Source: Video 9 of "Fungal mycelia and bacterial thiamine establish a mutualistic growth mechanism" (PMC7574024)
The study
The authors grow the filamentous fungus Aspergillus nidulans together with the bacterium Bacillus subtilis and use live imaging, genetics and chemical analysis to ask how the two organisms affect each other in space and in metabolism.

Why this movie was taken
It is a long two-colour recording of the co-culture. A. nidulans is green (channel labelled EGFP) and B. subtilis is red (channel labelled mCherry; the study's red strain carries mCherry on a plasmid). No mutant or added treatment is stated for this movie; the medium is probably minimal agar. Single field, one image every 10 min for about 19 h, with a clock printed for each channel (apparently h:min). Scale bar 200 µm. The first frame also has a transmitted-light (TL DIC) channel and the last does not. The frame count is about twice that expected, so the same period is probably shown twice, first with DIC and then fluorescence only; this is not stated, so check the clock for a restart.

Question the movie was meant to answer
How are the bacteria distributed relative to the fungus over time, and does this change during co-culture?

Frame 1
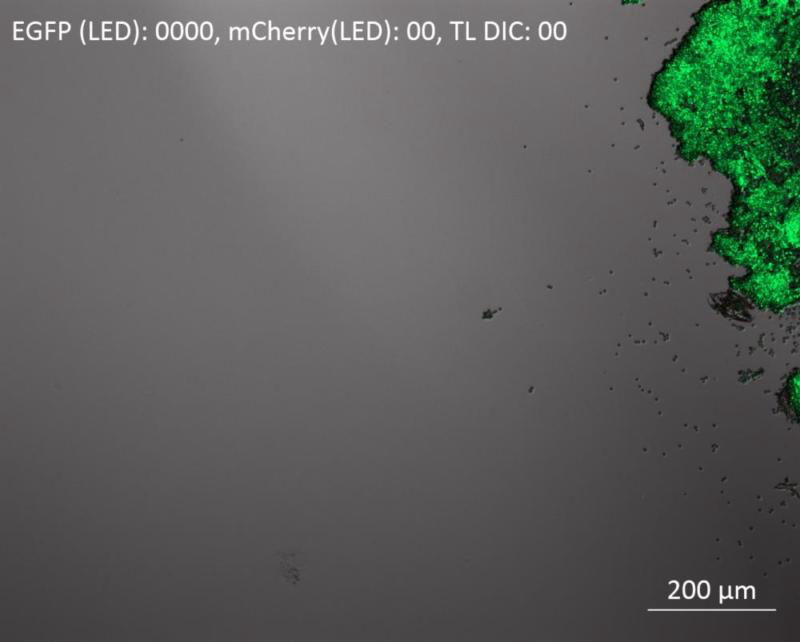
Two organisms share this agar surface. Aspergillus nidulans grows as hyphae, tubes that extend only at their tips, branch, and take up nutrients from the agar they colonise. Bacillus subtilis grows as dividing rods that can swim with flagella if a liquid film is present. In other fungal-bacterial pairs, hyphae serve as wet tracks for bacterial movement and leak nutrients, while bacteria may supply vitamins or antibiotics. The recording asks where the mCherry-labelled bacteria sit relative to the EGFP-labelled fungus, and whether that changes as the mycelium spreads.

At time zero the fungus appears to be still at the inoculum stage. Its EGFP signal comes from a dense, granular, ragged-edged mass, probably packed conidia, with grains a few micrometres across, about spore size or small clumps, scattered beyond it. These outliers show little EGFP, so they may be dim, dormant spores, though some could be debris. No hyphae radiate from the mass, so germination and outgrowth have not visibly begun, and most of the agar is uncolonised.

Bacteria cannot be placed yet: there is no clear mCherry signal, and single rods would be near the limit of detection at this scale. They may be sparse, weakly expressing, or outside the field.

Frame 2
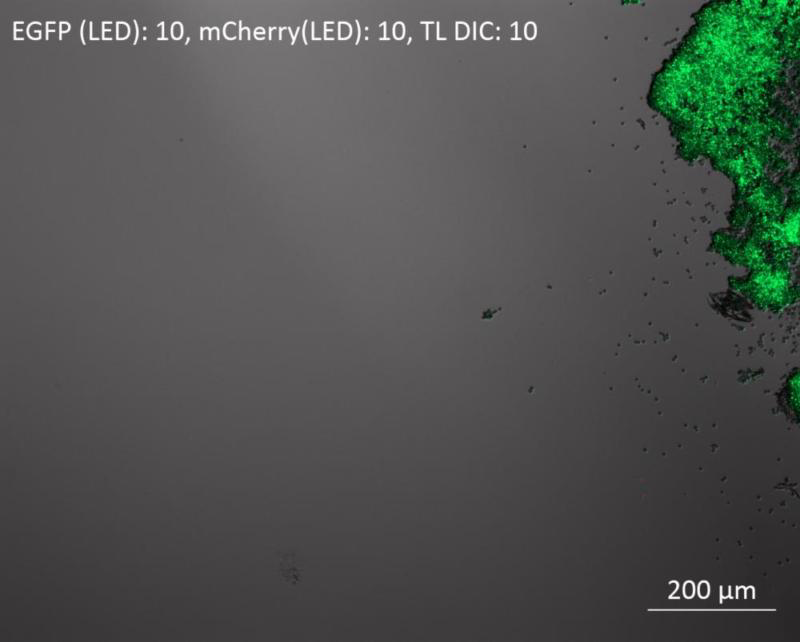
The fungus has not visibly begun to grow, as expected after ten minutes: in other work, *A. nidulans* conidia need several hours of rehydration, swelling and restarted metabolism before a germ tube emerges. The inoculum keeps its ragged outline and sends out no hyphae. The scattered grains around it hold their positions, which fits spores or debris resting on agar and argues against freely swimming bacteria.

Within the mass, EGFP has become patchier, dimming mainly on its inner side while the outer part barely changes. A stable protein like GFP is unlikely to be lost from some cells this fast, so the packed spores have more likely settled or shifted as the surface film redistributed, or the focus moved slightly.

A few very faint mCherry specks now appear at the mass, and two lie close together out on the agar. They could be the first detectable *B. subtilis* cells, but they are close to noise and need to persist or multiply before the bacteria can be placed.

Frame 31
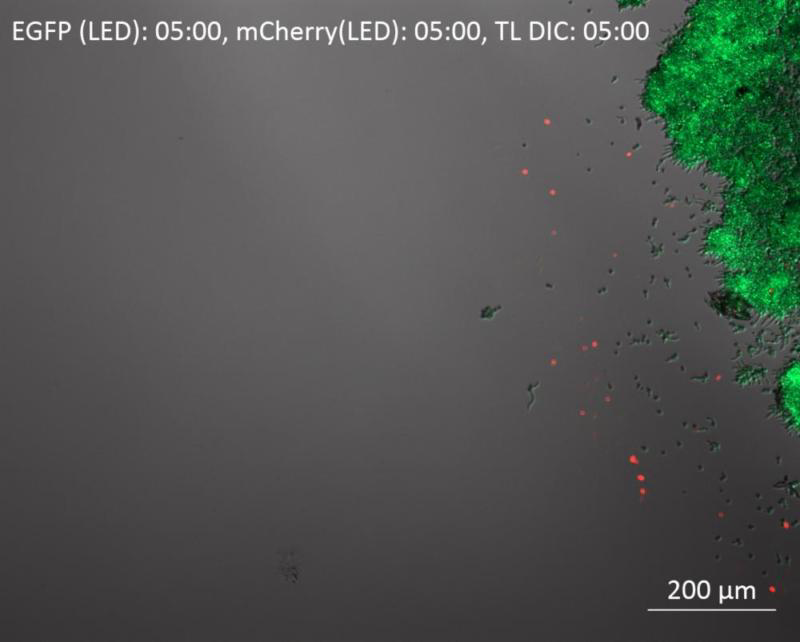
The fungus has broken dormancy. Conidia swell over the first hours; the isolated outlier already has a short germ tube by about three hours, and by four to five hours germ tubes fringe the inoculum and extend from many scattered grains, the isolated one reaching roughly 40 µm. This corrects my earlier doubt: many outliers were viable spores, although others remain round, so germination is uneven. EGFP dims across the mass within the first half hour, then climbs steadily, ending below its starting level inside the mass but above it along parts of the edge. The climb probably reflects swelling and resumed protein synthesis; settling or focus could explain the early dip, whereas bleaching alone would not reverse.

The bacteria can now be placed. The two specks on the agar persist and join a third by 40 minutes, and mCherry foci then increase to around twenty by five hours, mostly on open agar and among scattered spores, with few visible at the mass. Some, such as this row of three, stay fixed and brighten, suggesting mCherry accumulation with perhaps slow division; many others appear in new places from one frame to the next, so some cells probably move. No focus becomes a sizeable colony, and none clearly tracks along a hypha.

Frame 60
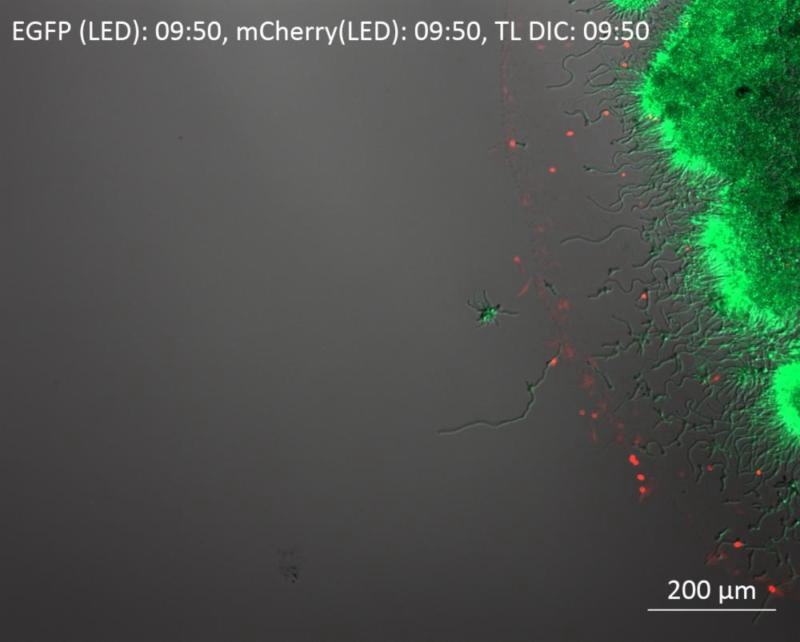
The fungus has moved from germination to sustained tip growth. Hyphae fringe the inoculum and curve outward singly, while the isolated germling lengthens from about 40 to over 200 µm. It grows from both ends, mainly away from the mass. EGFP rises most along the inoculum margin, probably because cells there have better access to fresh agar and are synthesising more protein; the interior stays dimmer.

The bacteria have probably begun multiplying. Dim mCherry specks lengthen into faint streaks by about seven hours, probably chains of dividing rods: in this study's recording of the bacterium alone, dim cells lengthen in place into similar chains. After about eight hours more mCherry appears between them, so that they form a loose band parallel to the inoculum edge. Most of this band lies ahead of the hyphal tips, so it is not explained by hyphal tracks; an old drop edge could have set its position. The row of three stays put, while other bright foci shift across open agar. The germling's shorter arm grows up to a stationary focus at about 7:50, so there the fungus reached the bacteria.

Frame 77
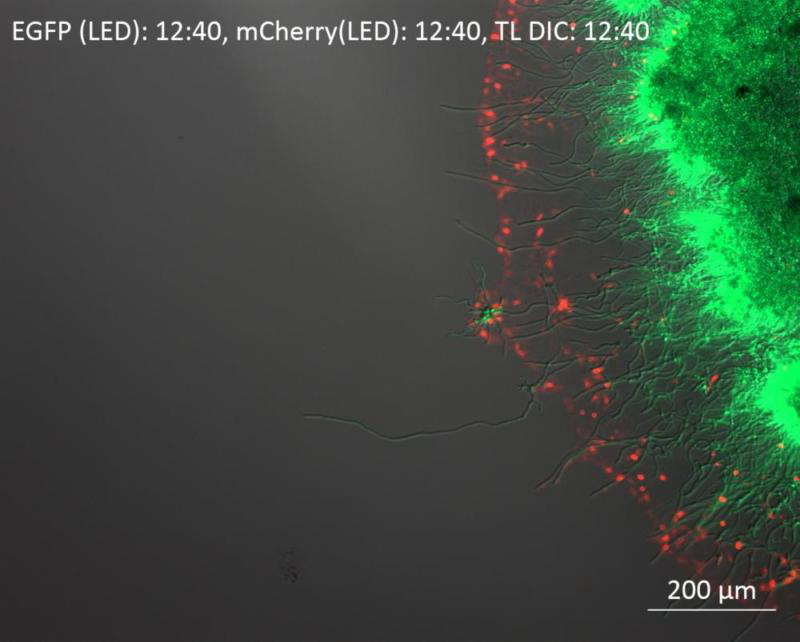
The mycelium is overrunning the bacterial band. Hyphae straighten into parallel outward runs, and from about 11:20 their tips begin crossing the band; several now lead it by tens of micrometres. The isolated germling's long arm gains about 200 µm, over 1 µm per minute, faster than before, as expected when a growing hypha supplies its tip with more wall-building vesicles. The EGFP-bright margin widens into the young hyphae.

*B. subtilis* becomes more abundant, probably through division and mCherry accumulation: faint streaks give way to many bright foci and clusters. Bacteria first appear around the small outlying germling cluster at 11:10 and soon surround it, within about 20 minutes of one of its hyphae reaching the band. Cells probably moved there through liquid held by those hyphae, perhaps drawn by nutrients. Yet the long germling arm and leading tips remain bare. Where few hyphae cross, the band's outer edge advances only about 20–45 µm, so a liquid-film boundary may still confine the bacteria; on the flank where hyphae cross and branch it has advanced about 70 µm and become pointed, the first sign that hyphae can move that boundary.

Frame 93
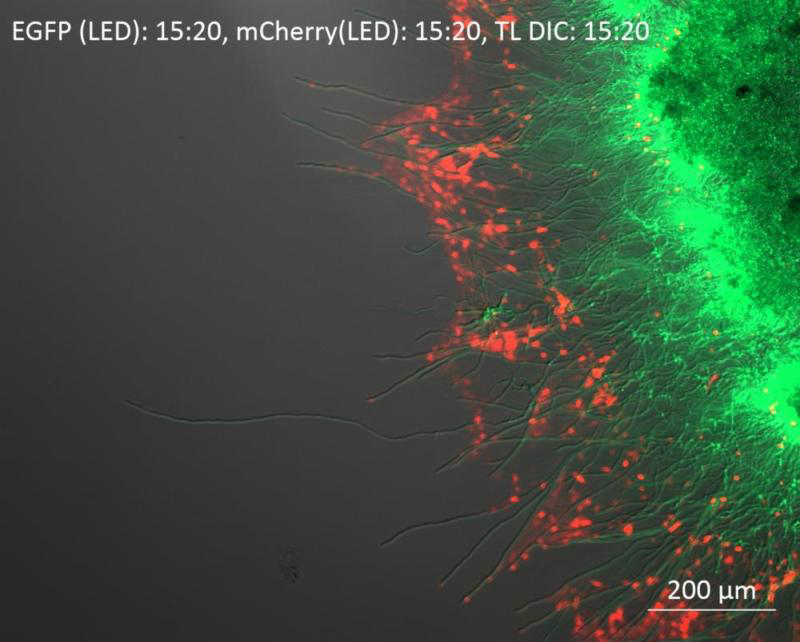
The hyphae are now carrying the bacterial front outward. From about 13:30, *B. subtilis* pushes forward in the upper mycelium where several hyphae run close together, and by 15:20 the broadest such lobe has advanced nearly 200 µm, against about 70 µm in neighbouring stretches. Its edge curves inward between hyphae and narrows to points along them, like a meniscus, so water held by the hyphae is probably extending the film in which the cells swim. Surfactant-driven sliding or pushing by division could contribute.

Foci lie at some leading tips on the lower flank by about 13:50, so the confinement I described earlier is being overcome by hyphal growth. The long germling arm, which gains about 290 µm (roughly 1.8 µm per minute), stays bare over most of its length, but from 14:40 its outermost 50 µm carries a weak mCherry signal that moves forward with the tip. If these are bacteria, they gather near the tip and leave no detectable trail along the arm.

mCherry clusters enlarge and rearrange, fitting both division and movement. The population stays concentrated in the young outer mycelium, while the denser hyphae behind it hold fewer, scattered bacteria.

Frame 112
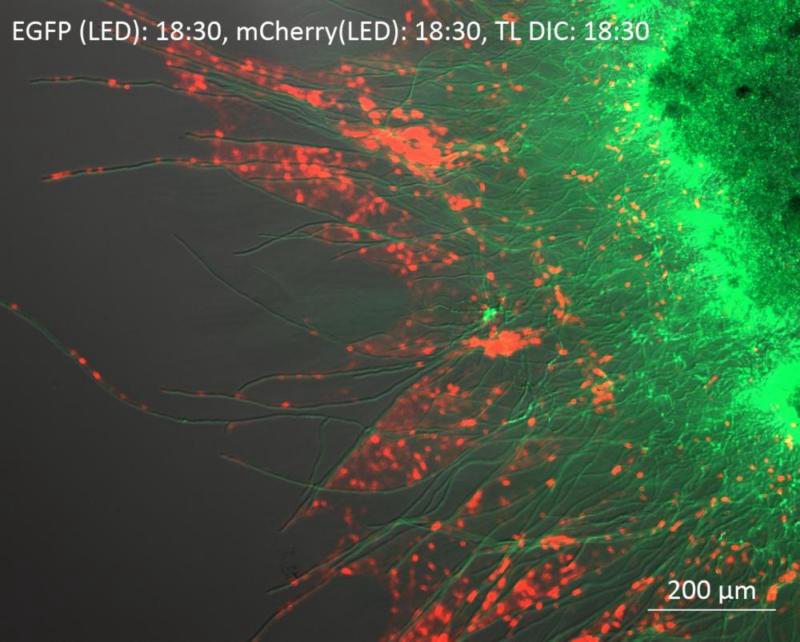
*B. subtilis* is now using hyphae as routes to the colony edge. On the long germling arm, the weak mCherry near the tip resolves into distinct foci by 15:40 and keeps pace with the tip, while much of the middle stays clear. The bacteria therefore probably ride in liquid that advances with the growing tip; in a faster recording from this study, mCherry cells move along a hypha within seconds and pack just behind its tip. From about 17:10 two of the arm's foci stop and brighten in place, so some travellers settle. Single leading hyphae elsewhere also carry files of foci to their tips.

Where hyphae run together, bacteria fill the gaps as broad, pointed sheets. The upper lobe advances roughly 250 µm, but the hypha-poor bay beside it only about 75 µm, supporting liquid held between hyphae as the limit on spread. A dense cluster gathers there, largest at about 17:20, then shrinks and stretches along the hyphae, fitting growth plus movement. Foci in the older mycelium more than double, from about 30 to over 70, many at the EGFP-bright margin, so colonisation extends inward too.

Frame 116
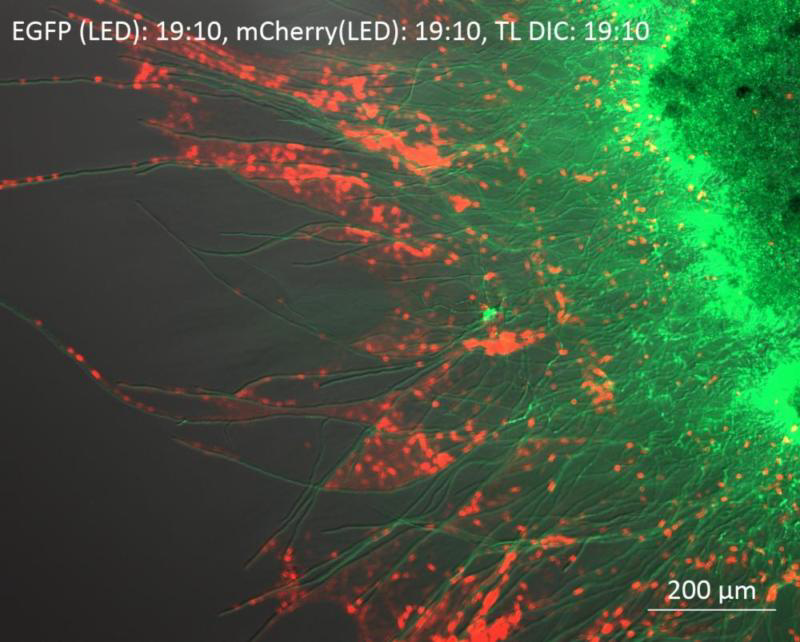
*B. subtilis* keeps pace with the growing hyphae, and its film is being rearranged as hyphae converge. Several tips advance 60–80 µm in 40 minutes (1.5–2 µm per minute). The two upper leaders leave the field with files of foci along them, while the bay without hyphae fills little.

One hypha grows up to the long germling arm, and between 18:40 and 18:50 a faint bacterial sheet abruptly appears in the narrow gap between them. The neighbouring lobe loses part of its area, so capillary flow has probably shifted liquid and cells toward the new gap. Near the upper bundle, a strip of bacteria spanning two hyphae moves about 60 µm outward, leaving the gap behind it almost clear. That suggests a liquid bridge advancing with the tips, rather than division pushing cells from behind.

Not all cells travel: foci partway along the germling arm and two clusters in older mycelium stay put, perhaps attached or short of free water, while the dense upper cluster loosens and spreads.

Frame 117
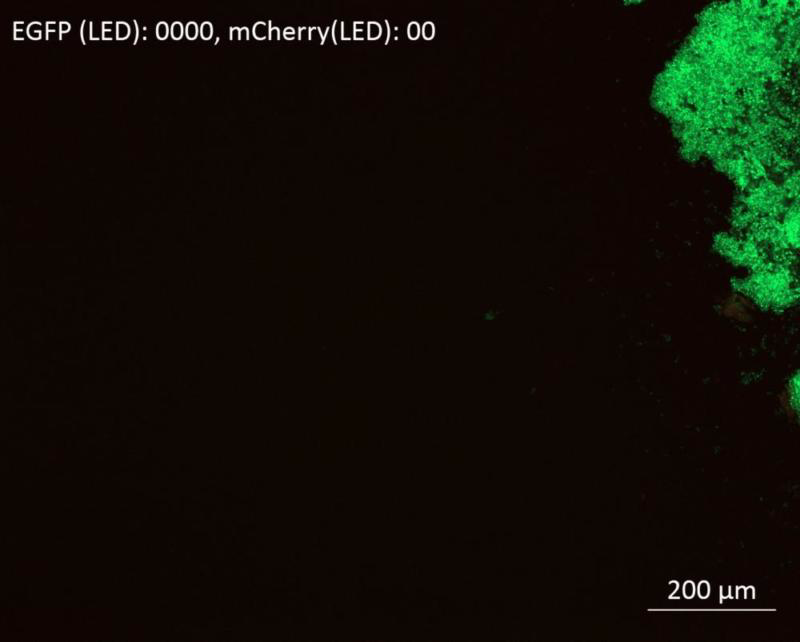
The living system has not reset: the clock restarts at zero, so this is the same co-culture replayed without transmitted light, and the loss of hyphae and bacteria is not death or dispersal.

With fluorescence alone, the dormant *A. nidulans* inoculum shows EGFP across the packed spores. Many outlying spores or small clumps carry only a trace, supporting dim, resting spores rather than debris alone. One faint outlier sits where the small germling cluster later shines brightly, so that cluster probably grew from spores already there, raising EGFP as protein synthesis resumed. The strong margin at 19:10 follows the original inoculum edge, fitting the greatest activity where spores meet open agar.

*B. subtilis* still shows no distinct mCherry foci. Two diffuse reddish patches beside the spore mass lack cell-like points and may be autofluorescent material, though dim bacterial clumps cannot be excluded. Most of the later bacterial signal therefore arose through growth, mCherry accumulation or arrival from outside the field.

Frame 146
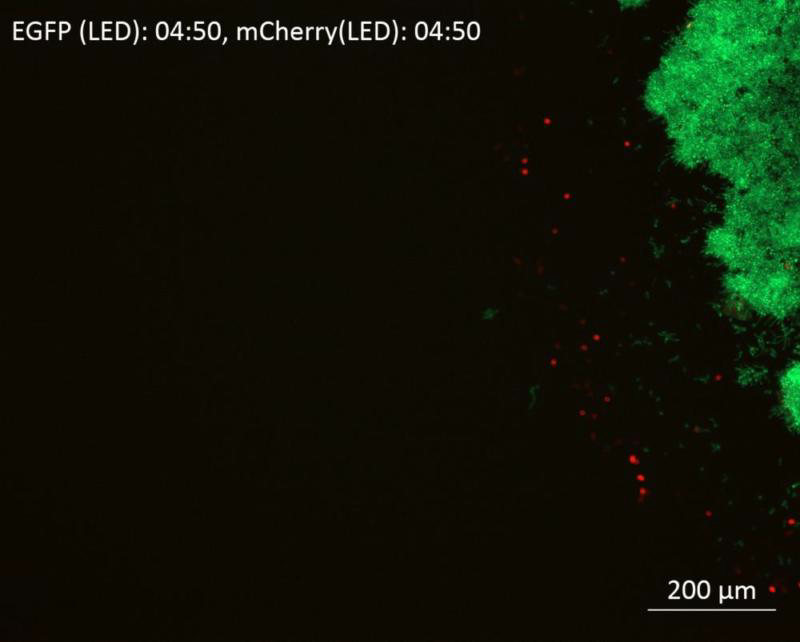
In this replay of the same hours, *B. subtilis* becomes detectable before *A. nidulans* makes hyphae, so its early placement cannot depend on hyphal tracks. The first mCherry signal is two faint specks of the row of three at ten minutes; clear foci appear by 40–50 minutes and lie mostly on open agar, up to about 200 µm from the inoculum. The bacteria behave in two ways. The row of three stays fixed and brightens, and one focus holds its place from 1:40 to 4:00 before a pair occupies the spot, through division or a neighbour's arrival. Others, including a bright group at 3:10, are gone from their places by 3:30, which fits swimming in a thin film.

The fungus shows its first short germ tube by about three hours, on the isolated germling, and more among scattered spores by about four. The germling, now nearly 40 µm long, arises where a faint spore lay at time zero. The inoculum margin moves out only about 10–15 µm as spores swell and germinate. The diffuse patch beside it neither grows nor spreads, favouring autofluorescent material over bacteria.

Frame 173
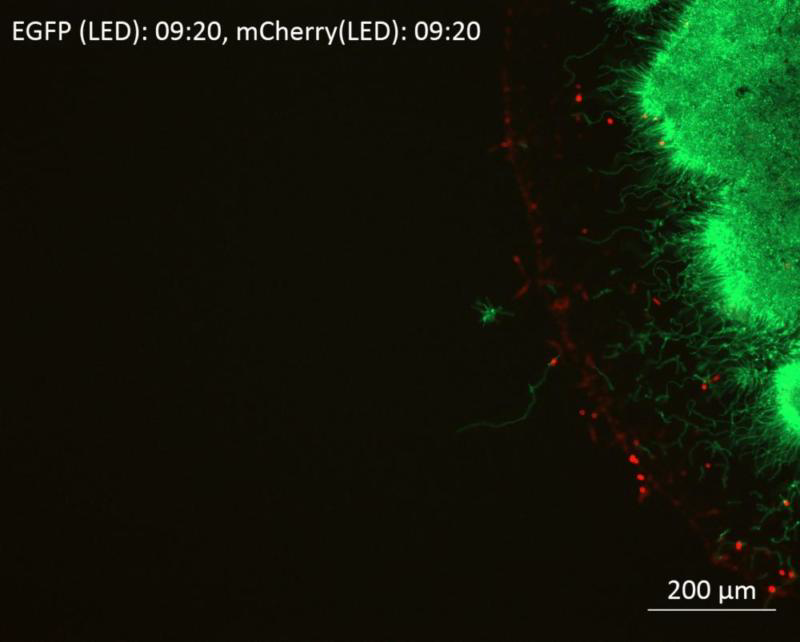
*B. subtilis* is collecting along what is probably the edge of a thin liquid film. Dim mCherry patches, some already faintly present at 4:50, lengthen into streaks and strengthen in place by about 7:00, probably as chains of dividing cells. Between 7:50 and 8:40 a narrow line of cells then appears over hundreds of micrometres in the upper part of the field and joins them into an arc. One or two divisions could hardly fill so much empty line, so cells probably swam or were carried there, although dim cells crossing the detection limit could contribute. This tempers my earlier emphasis on division. Around half of the bright foci change places within ten minutes but stay mostly inside the arc, as expected for swimmers held by a film edge, while the row of three remains fixed. In this study's recording of the bacterium alone, a few compact bright cells likewise stay put without dividing while dim neighbours make chains, so the fixed foci may include non-growing cells.

Fungal outgrowth follows separately: hyphae fringe the inoculum by about 7:00, and its margin then gains EGFP. The germling's short arm reaches a stationary bacterial focus at about 7:50, while its other arm extends beyond the arc without visible bacteria. Hyphae therefore do not set this first bacterial boundary.

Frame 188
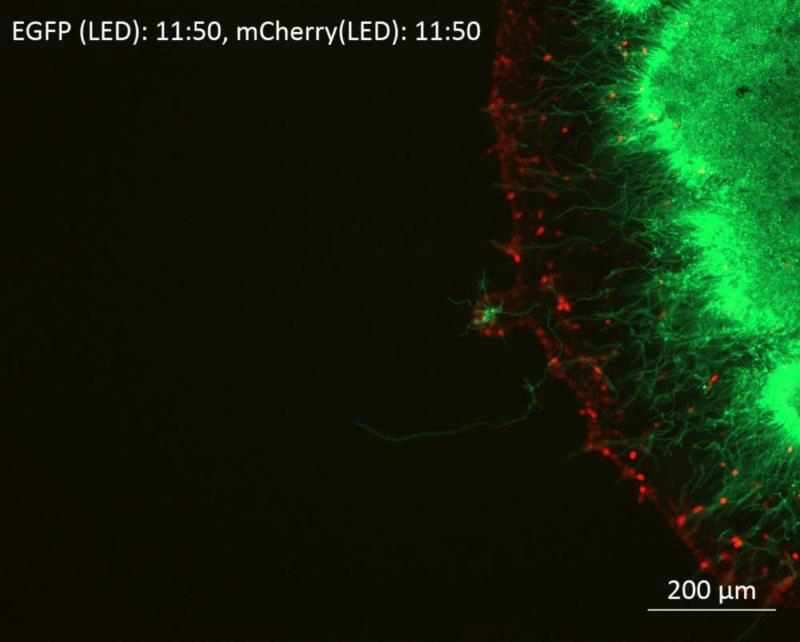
Hyphae now begin to reshape the liquid edge that had confined *B. subtilis*. Until 11:00 the arc holds nearly the same position while its mCherry line thickens and brightens, with more foci behind it, fitting continued division plus swimmers collecting at the edge. One hypha of the outlying germling cluster reaches the arc between 10:50 and 11:00. By 11:10 bacteria lie at that cluster, roughly 80–90 µm beyond the old line, and by 11:20 they surround it while the arc facing it breaks up; by 11:50 bacterial bands connect the two. Division could not cover that distance in ten minutes. The arc's film probably merged with water held around the cluster, letting cells flow or swim across, which strengthens my earlier idea of transport through hypha-held liquid.

Contact alone is not enough: the long germling arm, joined to the arc throughout, extends about 1 µm per minute yet carries no visible bacteria. Other hyphae are just reaching and crossing the arc, whose upper edge advances only about 20 µm, and the row of three remains fixed.

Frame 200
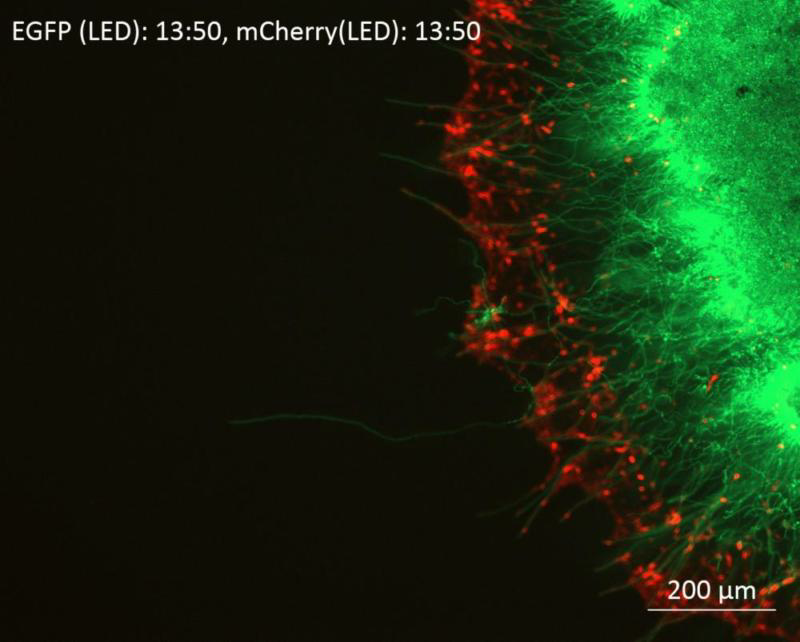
The hyphae are turning a smooth film edge into a scalloped one, and *B. subtilis* moves outward with it. Along the lower flank, the arc already has a point at crossing hyphae at 11:50 and curves inward between such points by 12:10–12:50. Capillary wicking along the hyphae is the likeliest cause. Between 12:10 and 12:30 a pointed sheet of bacteria reaches the branched base of the isolated germling and later fills in densely, yet the germling's long arm, extending about 1.7 µm per minute, stays bare. Several branches close together probably hold more water than one hypha.

The upper front advances about 75 µm, fastest after 13:10, while leading tips stay roughly 100 µm ahead. Some of these upper hyphae have a faint mCherry tint without foci: dim cells or autofluorescence. On the lower flank, by contrast, foci sit at the very tips of two single hyphae by 13:50. Foci multiply and cluster behind the edge, fitting division plus gathering, while the row of three stays fixed within the thickening mycelium.

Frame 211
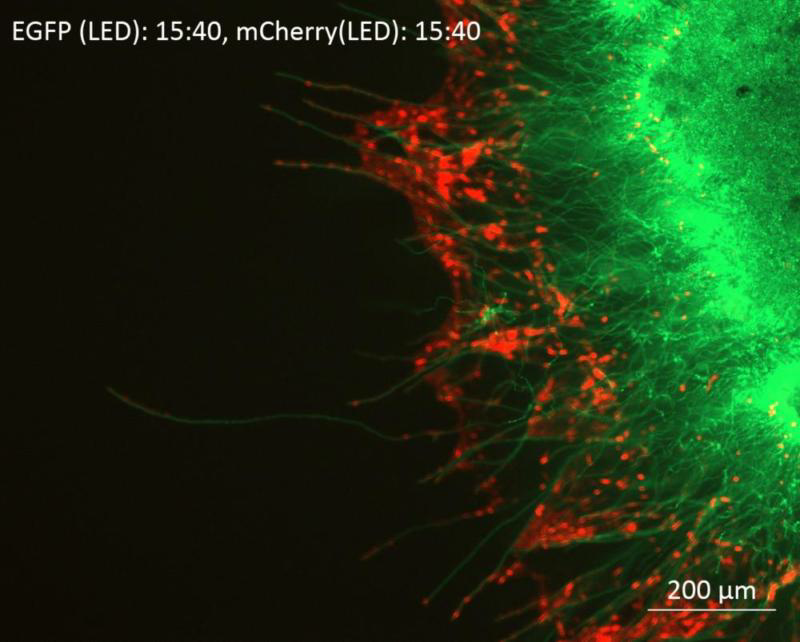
The growing hyphae are stretching the bacterial film into separate sheets and bridges. *B. subtilis* advances roughly 150 µm in the upper lobe, where several hyphae run close together, but much less in the bay near the germling cluster. Tips there grow about 1.7 µm per minute and stay ahead of the film. On the lower flank, the band breaks into pointed sheets; a bacterial strip spanning hyphae appears by 14:40 and moves some 60–70 µm outward by 15:40, leaving the area behind it nearly clear. This supports a moving liquid bridge, since division would keep that area filled.

Leading hyphae that had only a faint mCherry tint now carry foci, some at their tips, so the tint probably included dim bacteria. The long germling arm shows the same sequence: its tip is bare until 14:20, has a weak signal at 14:40 and carries distinct foci by 15:40, while the middle stays bare. The signal moves forward with the tip, over 400 µm from the dense band, and no growing trail connects them. A few cells therefore probably swam out quickly and multiplied or gathered there, rather than spreading along the arm by division.

In the upper lobe, foci merge into a dense cluster by 15:20, fitting gathering plus division.

